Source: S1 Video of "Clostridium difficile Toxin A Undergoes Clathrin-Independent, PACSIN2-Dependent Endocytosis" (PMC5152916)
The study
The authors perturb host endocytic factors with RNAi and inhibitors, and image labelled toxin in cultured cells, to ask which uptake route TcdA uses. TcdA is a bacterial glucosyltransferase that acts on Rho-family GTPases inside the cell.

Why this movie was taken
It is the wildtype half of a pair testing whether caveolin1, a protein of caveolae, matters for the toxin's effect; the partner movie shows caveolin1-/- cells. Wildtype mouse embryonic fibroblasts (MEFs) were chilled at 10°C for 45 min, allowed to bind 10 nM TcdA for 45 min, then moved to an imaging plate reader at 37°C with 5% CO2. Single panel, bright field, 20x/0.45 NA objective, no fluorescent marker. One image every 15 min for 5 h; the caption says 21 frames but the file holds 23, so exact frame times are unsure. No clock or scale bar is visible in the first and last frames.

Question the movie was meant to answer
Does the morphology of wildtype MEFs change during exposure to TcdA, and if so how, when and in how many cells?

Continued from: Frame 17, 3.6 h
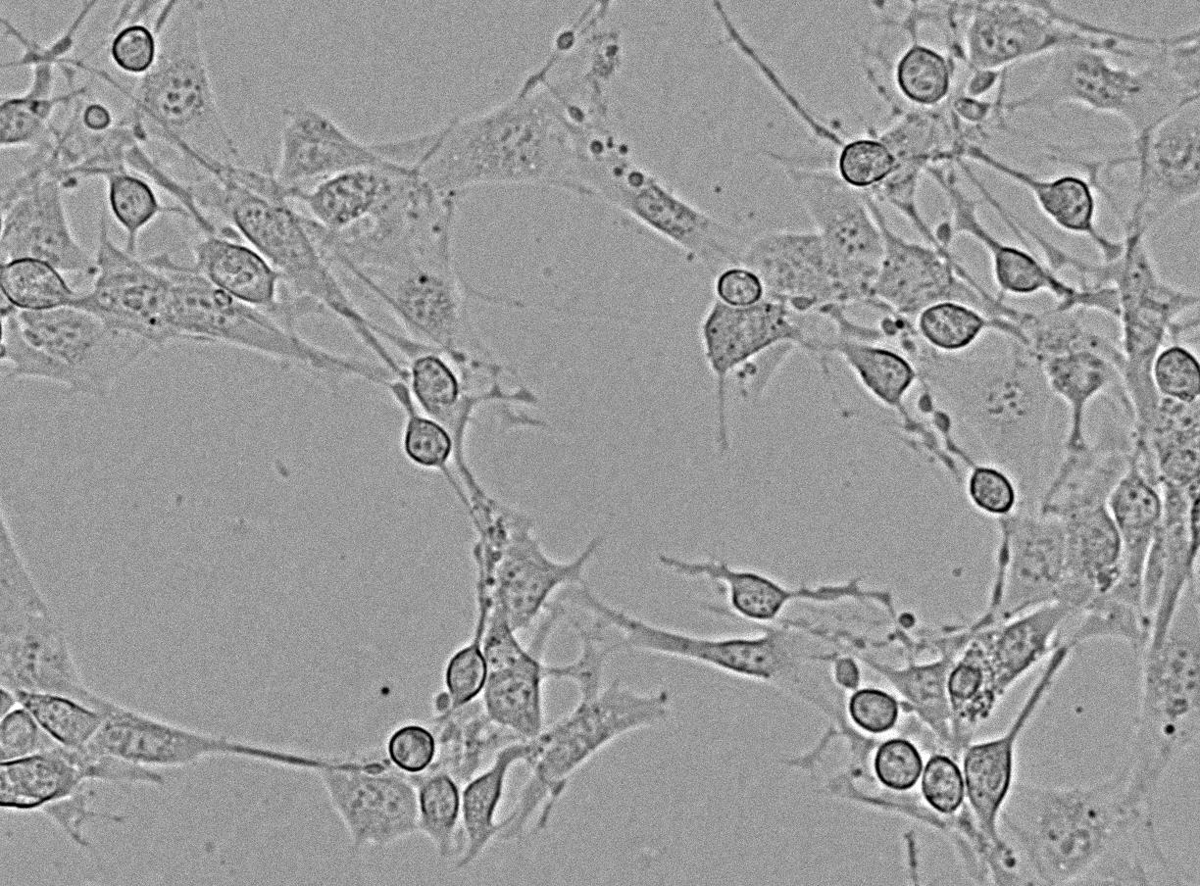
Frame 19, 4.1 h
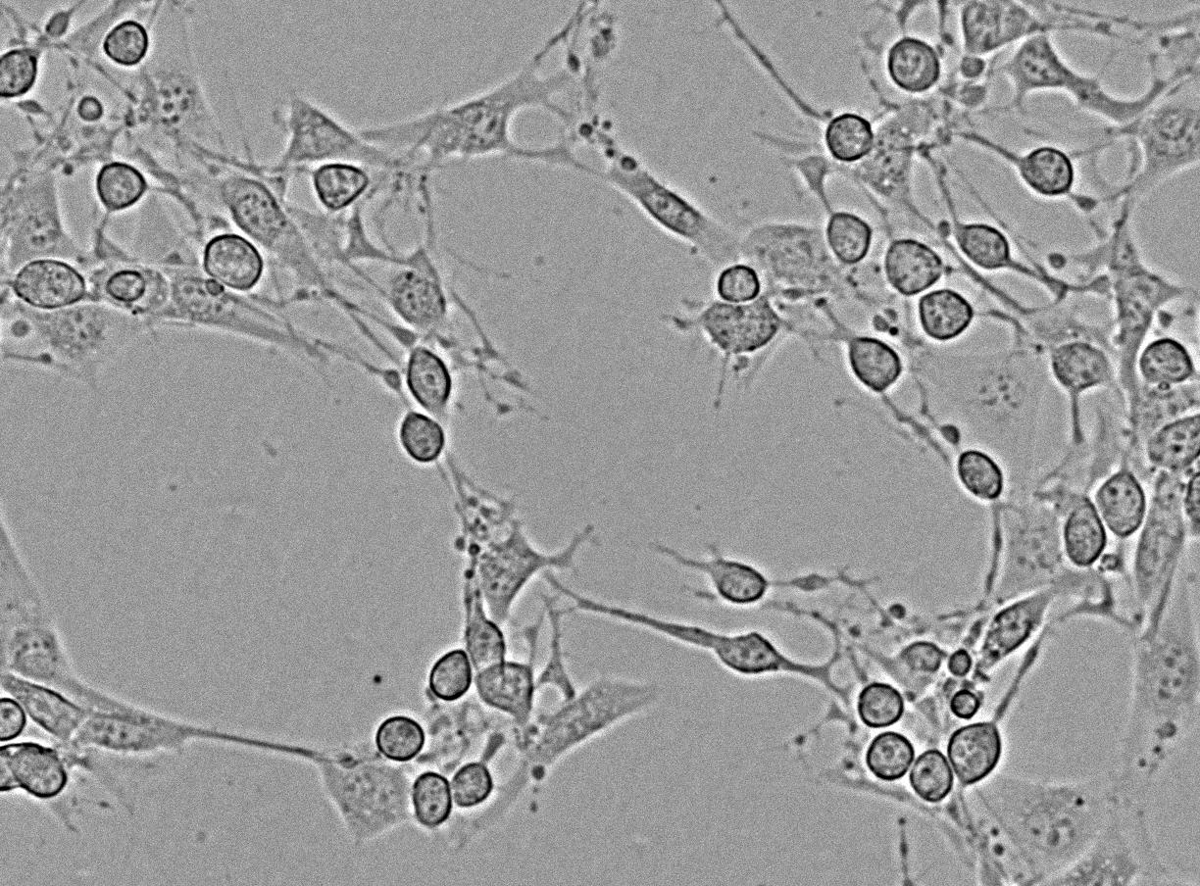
Rounding is now becoming the common state, and the toxin's target pathway seems to be failing even in cells that had held out. In the group right of the central gap, two flat cells round up mostly in the last 15 minutes, and two neighbours nearer the right border draw into smooth ovals. A spindle cell at the bottom edge is already a ball by 3.9 h. The broad bridging cell at the top opens a round window in its lamella, suggesting that thin margins give way while anchored arms hold.

The former large sphere, which had flattened as one cell, now shrinks and shortens its tail, bordered by short spikes. That fits a failed division followed by further Rho-family inactivation. I see no clear respreading among the other rounded cells, so recovery no longer balances loss.

The blebbing lower-right body has broken down into two small dense spheres, each about half the width of the rounded cells beside them, among scattered granules, which strengthens the case for cell death; its larger neighbour survives and narrows. Most rounded cells keep smooth outlines, arguing against general lysis. Several very flat cells remain.

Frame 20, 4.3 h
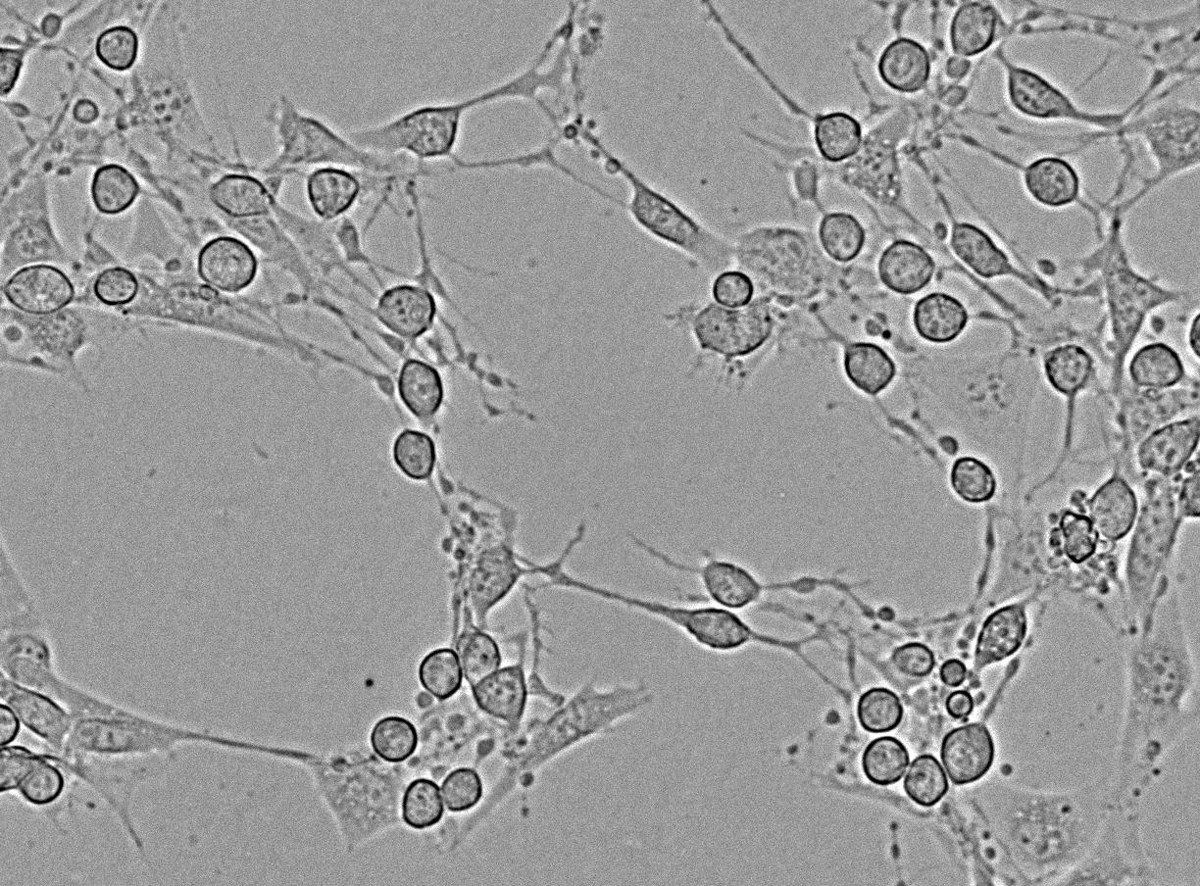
Cell rounding continues, and a second fibroblast now goes beyond it into probable death. Near the right border, a smooth oval cell breaks within one interval into a lobed, dense body ringed by blebs and granules, while the cell touching it stays smooth. This looks like apoptosis, which TcdA can trigger in other cells (PMC4690124). Blebbing needs contraction, and in dying mouse fibroblasts caspase-cleaved ROCK1 supplies it (PMC8087448), so it need not mean that Rho signalling is intact; no death marker confirms this.

The top bridging cell shows how spread area is lost: the window in its lamella widens until only two thin, anchored arms remain and the body becomes a spindle. Other cells round up at the top right and left of the central gap, and one near the right border becomes a sphere on a long stalk. Earlier rounded cells stay rounded, consistent with persistent GTPase inactivation, yet a few very flat cells still hold out.

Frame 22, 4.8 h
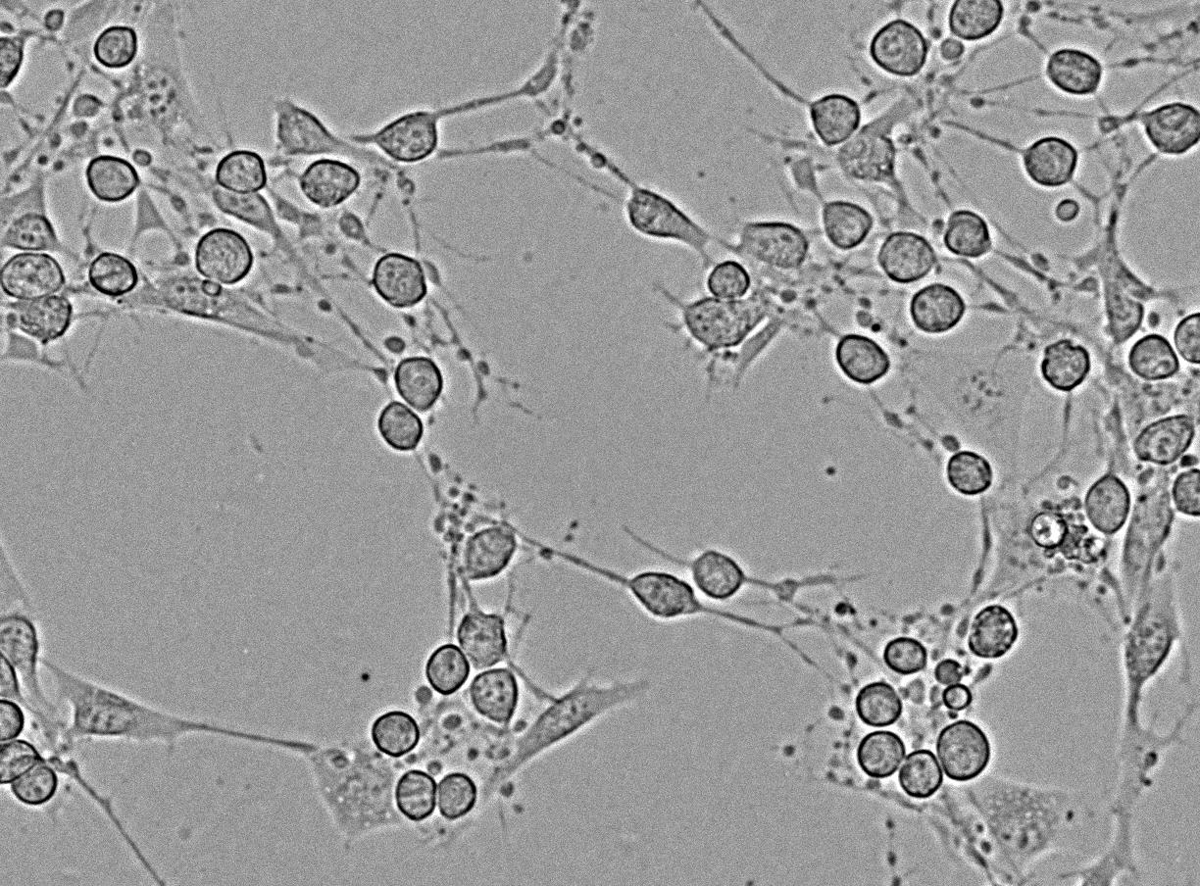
The toxin response is now reaching late holdouts, and most fibroblasts have lost their spread shape. By 4.5 h the spindle in the upper-right group and another below it have pulled their tapered ends into compact bodies, and the flat cell at the right border has thickened. The granular flat cell beside the central gap, still spread at 4.5 h, is a dense oval by 4.8 h. Thin, beaded processes often stay attached, so anchorage still fails last. No rounded cell clearly respreads, as expected if Rho-family GTPases remain glucosylated.

The dying cell near the right border has broken into a bright vesicle and ragged granules, strengthening the case for death, probably apoptosis. The larger neighbour of the cell that died earlier at the lower right has become a sphere lined by small vesicles or granules, from stress or from engulfed debris; nothing here tells which. Most rounded cells stay smooth.

A few very flat cells persist, perhaps through lower toxin dose or uptake. Without a toxin-free control here, timing and persistence carry the argument; caveolin1's role needs the knockout movie.

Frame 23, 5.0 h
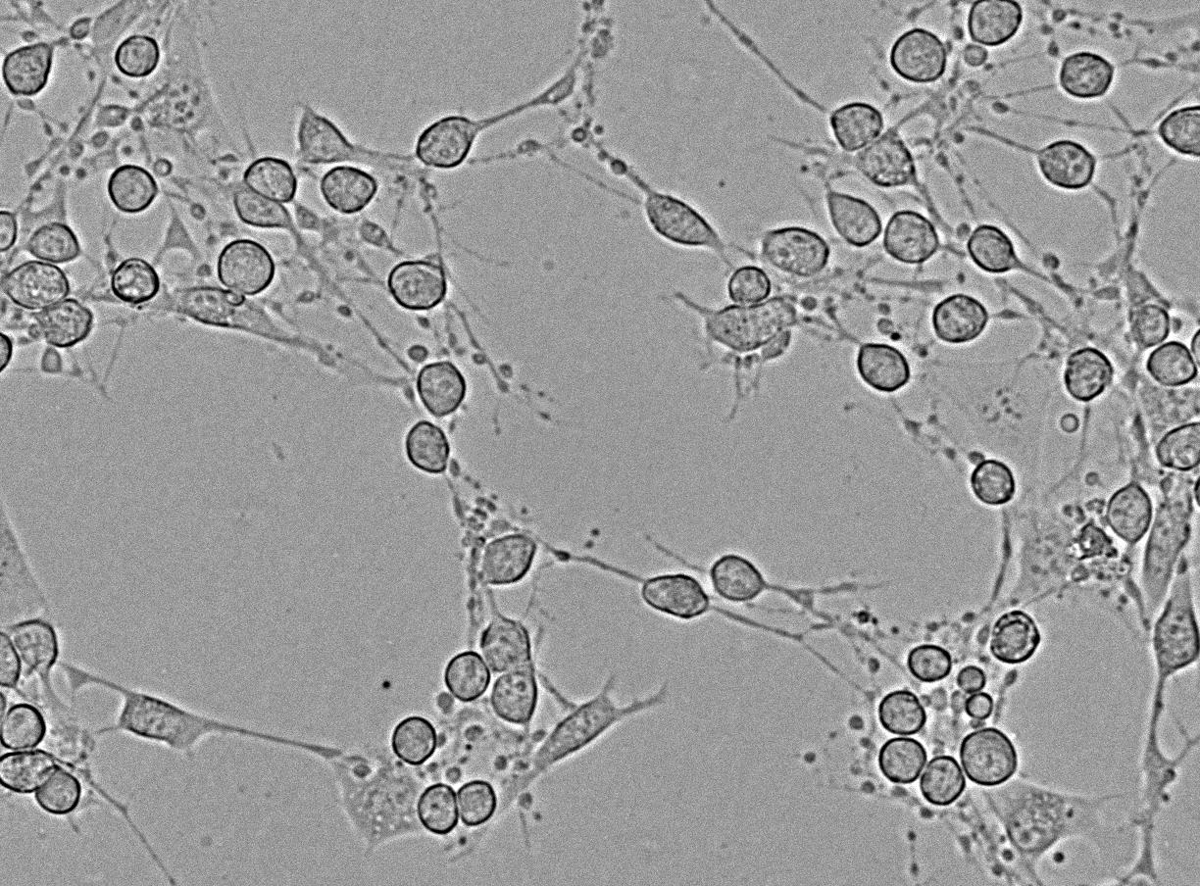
Most fibroblasts now stay rounded, and the remaining spread ones keep losing area to the end. In the upper-right group, a long spindle cell gathers its body into a small oval below its anchored process. The elongated cell near the gap at bottom centre narrows, and its broad end becomes a fork, while the flat cell near the right border draws in its margin. Continued Rac and Rho inactivation would explain this: edges collapse first, and anchored arms hold.

The dying cell near the right border has lost its bright vesicle and shrunk to a dark remnant among granules, consistent with late apoptosis. The stalked sphere stays whole, without distinct blebs. The rounded neighbour below it keeps its inner ring of vesicles or granules, meaning unclear.

Over 5 h, wildtype MEFs thus went from mostly spread to mostly rounded, asynchronously and chiefly after about 2–3 h, with a few flat cells remaining. That delay fits uptake before cytosolic action; caveolin1's part needs the partner movie.

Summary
Fibroblasts stay spread because Rac and Cdc42 drive edge assembly while RhoA sustains stress fibres and mature adhesions. From other work, TcdA is endocytosed, crosses acidified endosomal membranes and glucosylates these GTPases, switching them off (PMC8764291). The movie shows only the resulting shape change. At 0.0 h nearly all cells are flat or spindle-shaped in a tense network. Until about 1.6 h single cells retract, and a few partly recover, so actin assembly still works; motility, rewarming or mitosis could explain this phase. After about 1.8 h compaction spreads, and by 3.0 h a growing minority is rounded. Rounding accelerates between about 3.2 and 4.1 h and becomes the common state, with no clear respreading of toxin-rounded cells afterward. Bodies usually condense while thin arms stay anchored, so spread margins fail before the last attachments. By 5.0 h most cells are smooth spheres or ovals, two have probably died (blebbing from 3.4 and 4.3 h), and several remain spread.

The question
Wildtype MEFs do change: they go from spread to rounded, often keeping thin, beaded arms. Onset is asynchronous, chiefly after 2–3 h. A rough count of smooth, compact bodies rises from about 6 at 2.3 h to 14 at 3.0 h and 40 at 4.1 h, missing some touching cells; by eye about 55 of 70 visible cells are rounded at 5.0 h. The frames at 0.0, 3.0, 4.1 and 5.0 h show the sequence, while partial recoveries before 1.6 h show why early retractions are weak evidence. The movie answers the morphological question clearly, with exact times uncertain. It answers only partly whether TcdA causes the change, because no toxin-free control is shown. In the partner movie, caveolin1-/- cells also round, over a similar window, so caveolin1 does not look necessary for rounding under these conditions; with one field each, a modest difference in rate could be missed, and neither movie shows the uptake route.

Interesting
1. A few very flat cells persist at 5.0 h, including ones right of the central gap and at the lower right, beside fully rounded neighbours. They may take up less toxin or tolerate more GTPase loss. Their persistence is clear, the cause is not. Imaging labelled TcdA, then staining the same cells for unglucosylated Rac1, would separate these.

2. Retracting cells leave beaded processes, and small round bodies line their former paths by 5.0 h. Thin processes may pearl under membrane tension as actin support fails, then fragment. The beading is clear, the mechanism a guess. Membrane and F-actin reporters, with a glucosyltransferase-dead toxin, would test it.

3. One cell is a sphere from 0.9 to 3.0 h with an inner ring, stretches into two notched lobes at 3.2 h, flattens as one cell by 3.6 h, then shrinks. This looks like a slow mitosis whose furrow failed, as loss of RhoA could cause. The shape sequence is clear, the mitotic reading fairly likely, toxin as the cause a guess. A histone reporter, with and without toxin, would tell.

